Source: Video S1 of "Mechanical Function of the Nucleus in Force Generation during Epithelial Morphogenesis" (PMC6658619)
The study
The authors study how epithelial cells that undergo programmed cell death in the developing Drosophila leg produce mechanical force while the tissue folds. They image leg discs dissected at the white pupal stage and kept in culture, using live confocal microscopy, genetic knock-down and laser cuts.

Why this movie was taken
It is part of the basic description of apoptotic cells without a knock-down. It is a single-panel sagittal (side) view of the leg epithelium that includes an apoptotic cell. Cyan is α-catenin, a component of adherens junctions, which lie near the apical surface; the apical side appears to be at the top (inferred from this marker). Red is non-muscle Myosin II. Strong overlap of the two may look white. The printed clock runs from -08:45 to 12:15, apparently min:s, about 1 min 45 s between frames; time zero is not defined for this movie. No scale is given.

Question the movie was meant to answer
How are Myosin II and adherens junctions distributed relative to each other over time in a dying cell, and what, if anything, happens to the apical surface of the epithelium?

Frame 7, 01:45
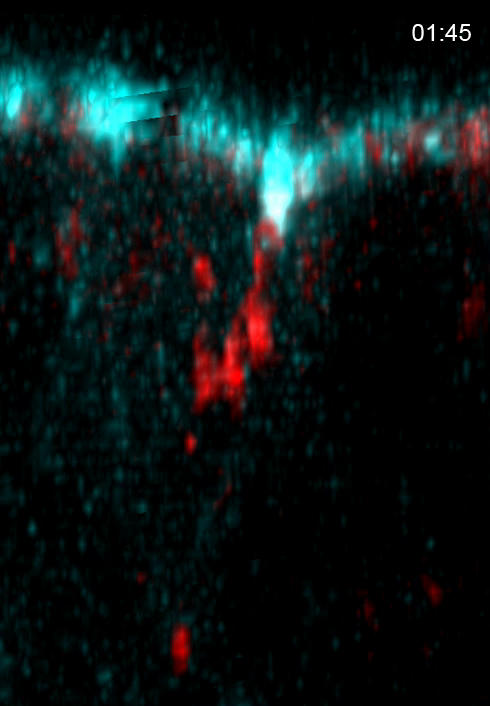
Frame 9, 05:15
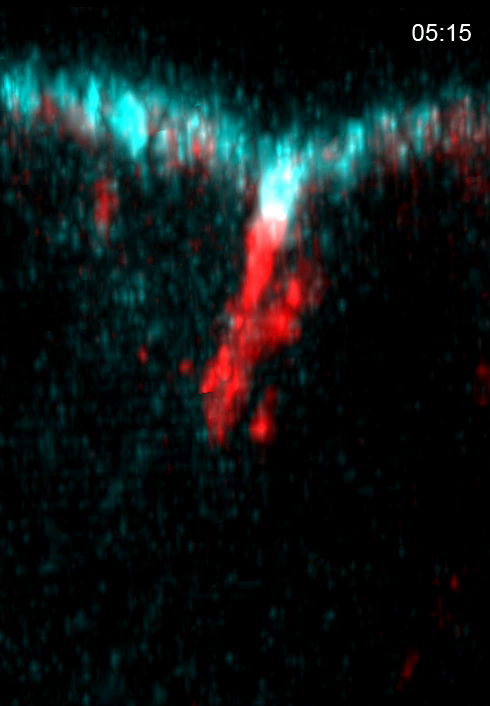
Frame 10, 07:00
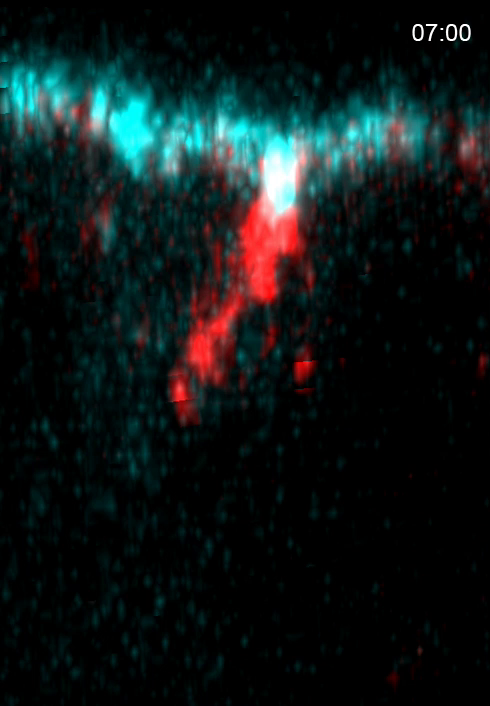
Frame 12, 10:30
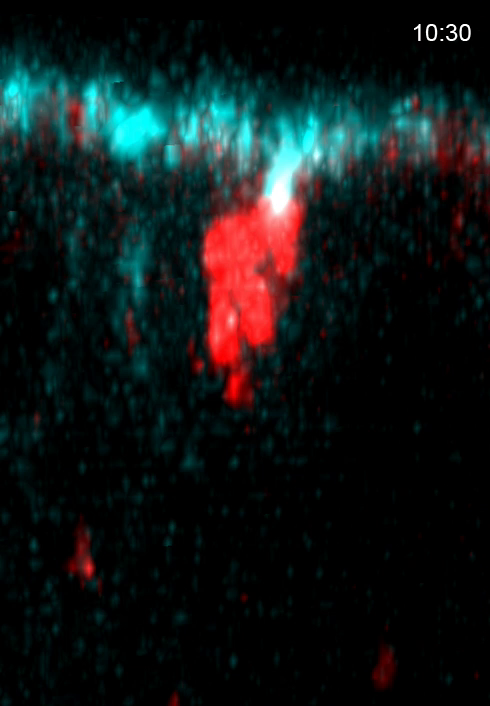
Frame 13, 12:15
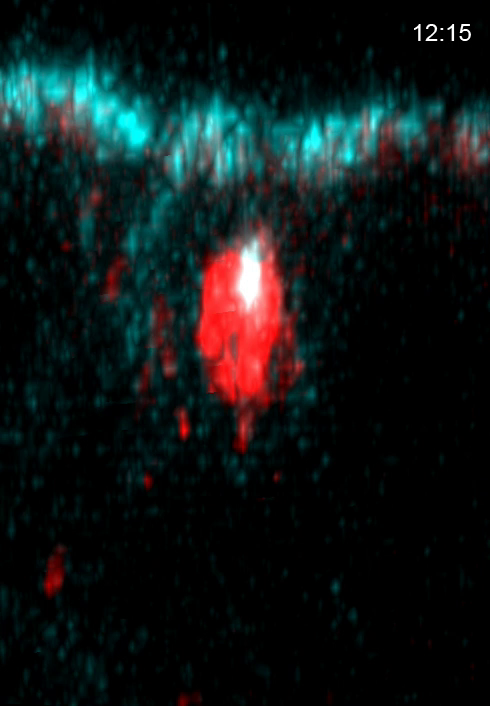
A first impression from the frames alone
A second junction patch moves toward the dying cell and stays close after the V relaxes. Seen: by eye, the lateral distance between the two patches is fairly stable from -05:15 to 00:00, falls by about a fifth by 05:15 as the cable forms, and does not clearly recover by 10:30. By 12:15 the second patch has not moved back. Inference: the dying cell may draw neighbours together in the plane, and this in-plane shortening may outlast the vertical pull, so area loss and neighbour convergence could keep the lasting shape change when the cable is gone. The patch loosened at -01:45, so its identity is not certain.

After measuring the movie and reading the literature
Bright junction patch shifts slightly toward dying cell
On one side of one dying fly-leg cell, a bright spot of junction protein ends up about 0.3-0.6 micrometres closer, but the spot changes shape, image seams hide part of it in the earlier frames, and the one comparable movie shows no such approach, so lasting sideways squeezing of the tissue is not shown.

What could not be tested comes first. Lasting in-plane shortening needs neighbours tracked on all sides after the dying cell lets go. Here one patch, on one side of one cell, can be followed in a side view, and the dying apex leaves the junction band only in the last of 13 frames. Cause, out-of-plane motion and persistence after release are therefore untested.

What is seen: the brightest part of the patch does end up closer. Peak distance is 173-190 px in frames 1-2 and 149-155 px in frames 8-12; arc length along the bent surface falls as well, so tilt is not the reason. With the bar in Fig. 1B this is about 0.35-0.56 µm.

What speaks against shortening of the tissue: the space between the facing edges of the two clusters is 122 and 107 px in frames 1-2 and 108-119 px in frames 8-12. The dying apex narrows, and the patch loses its left part. Straight seams cut through or beside the patch in frames 3-7, where signal on its right is dimmed. Adding similar dimming to clean frames moves the measured peak 0-18 px away from the cell, so part of the apparent fall from those frames may be artefact. The patch splits at frame 5. Tissue midway shows no graded approach, and most of the approach on the right precedes the cable, fitting the apical constriction that the paper places first.

What speaks for a real local pull: frames 1-2, with few seams near the patch, still give 19 px by matching, and a window further left moves 13-14 px the same way. I leave this at about one in four.

Repeats: 0 of 1. In Video S2, which has a V, the left landmark is 49 px away both before and during the V. It is 43 px late, within one SD and while the cell is leaving; the right landmarks end further away. With klarsicht RNAi there is no approach. With talin RNAi, and no V, a left ridge nears while a right one recedes; that track hops, so it is only weak evidence that such motion needs no V.

The paper shows these frames in Fig. 1B. Its other figures on this force score V present or absent, vertical recoil, apical angle and folds; no lateral distance was found there or in the supplement text. The nearest paper opened, PMC6609679, already reports neighbours constricting in a graded way around cells that pull apico-basally in the leg disc, and a review states that neighbours are pulled toward dying leg cells.

Verdict: a small shift in one patch, partly inflated by seams and reshaping; the general idea is known, and its lasting form is not shown.

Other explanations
1. Real local pull of neighbours toward the dying apex, about 25%. For: onset at frame 7 with the cable; x~60 window +13 to +14 px; arc length falls; such pulls are known. Against: midway window (x~200) moves -2 to -4 px while jumping +16 to +19 px within the baseline; right window (x~340) approaches 23-26 px, but 15-16 of it occurs before the cable, as apical constriction would give; 0 of 1 comparable movies repeats it.
2. Movement of left-hand tissue unrelated to the cable, about 8%. For: in talin RNAi (no V) a left ridge-to-cell distance goes 308 to 208 px while the right one grows 143 to 258, although that ridge track hops and the apex detaches part-way. Against: timing; the x~290 window hardly moves.
3. In-plane shortening that outlasts the cable and holds the fold, about 2%. Against: only one frame follows detachment. No cable-depleted counterpart of this movie with tracked neighbours exists here.

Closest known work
Nearest: PMC6609679 (opened), same tissue, cells induced to delaminate by Snail: an apico-basal myosin cable pulls the surface, and neighbours constrict apically at rates graded by row (its Fig. 2d,e, n = 22 cells), ending in a stable invagination. Same: neighbours respond in plane to an apico-basal pull and a lasting shape follows. Differs: EMT not apoptosis, cell area not patch distance.
PMC5187944 (review, opened): on the 2015 leg study (Monier et al., original not opened), neighbours are pulled toward apoptotic cells and constrict apically. Differs: no duration of in-plane distance in the passages read.
PMC6658619 (opened): same movie, vertical deformation only.
PMC8508646 (opened): keyword hits were only title and references.
PMC9233712 (abstract only): apical constriction in notum extrusion.
Left as new: only whether the lateral approach outlasts the V in a single apoptotic cell, which this movie does not establish.

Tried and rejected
Strip matching in 2D: large jumps and weak deep-tissue correlation, so no drift correction. Right-side peak tracks hop between spots and were not used. Frame 13 distance is meaningless because the apical cluster is internalised.
mmc3, Video S2, V at frames 8-9, mean of frames 1-7, then 8-10, then 11-15: left neighbour 49, 49, 43 px (SD 7); right 118, 113, 125 (SD 6); far right 164, 169, 180 (SD 5); left-to-right landmarks 167, 163, 168, with one 150 px reading at frame 8. The late left value of 43 leans toward approach, but is within one SD and the cell is leaving the band; both right ones go the other way.
mmc4, klarsicht RNAi, no V: 215, 216, 228 px over successive thirds, no approach.
mmc7: one side approaches, the other recedes.

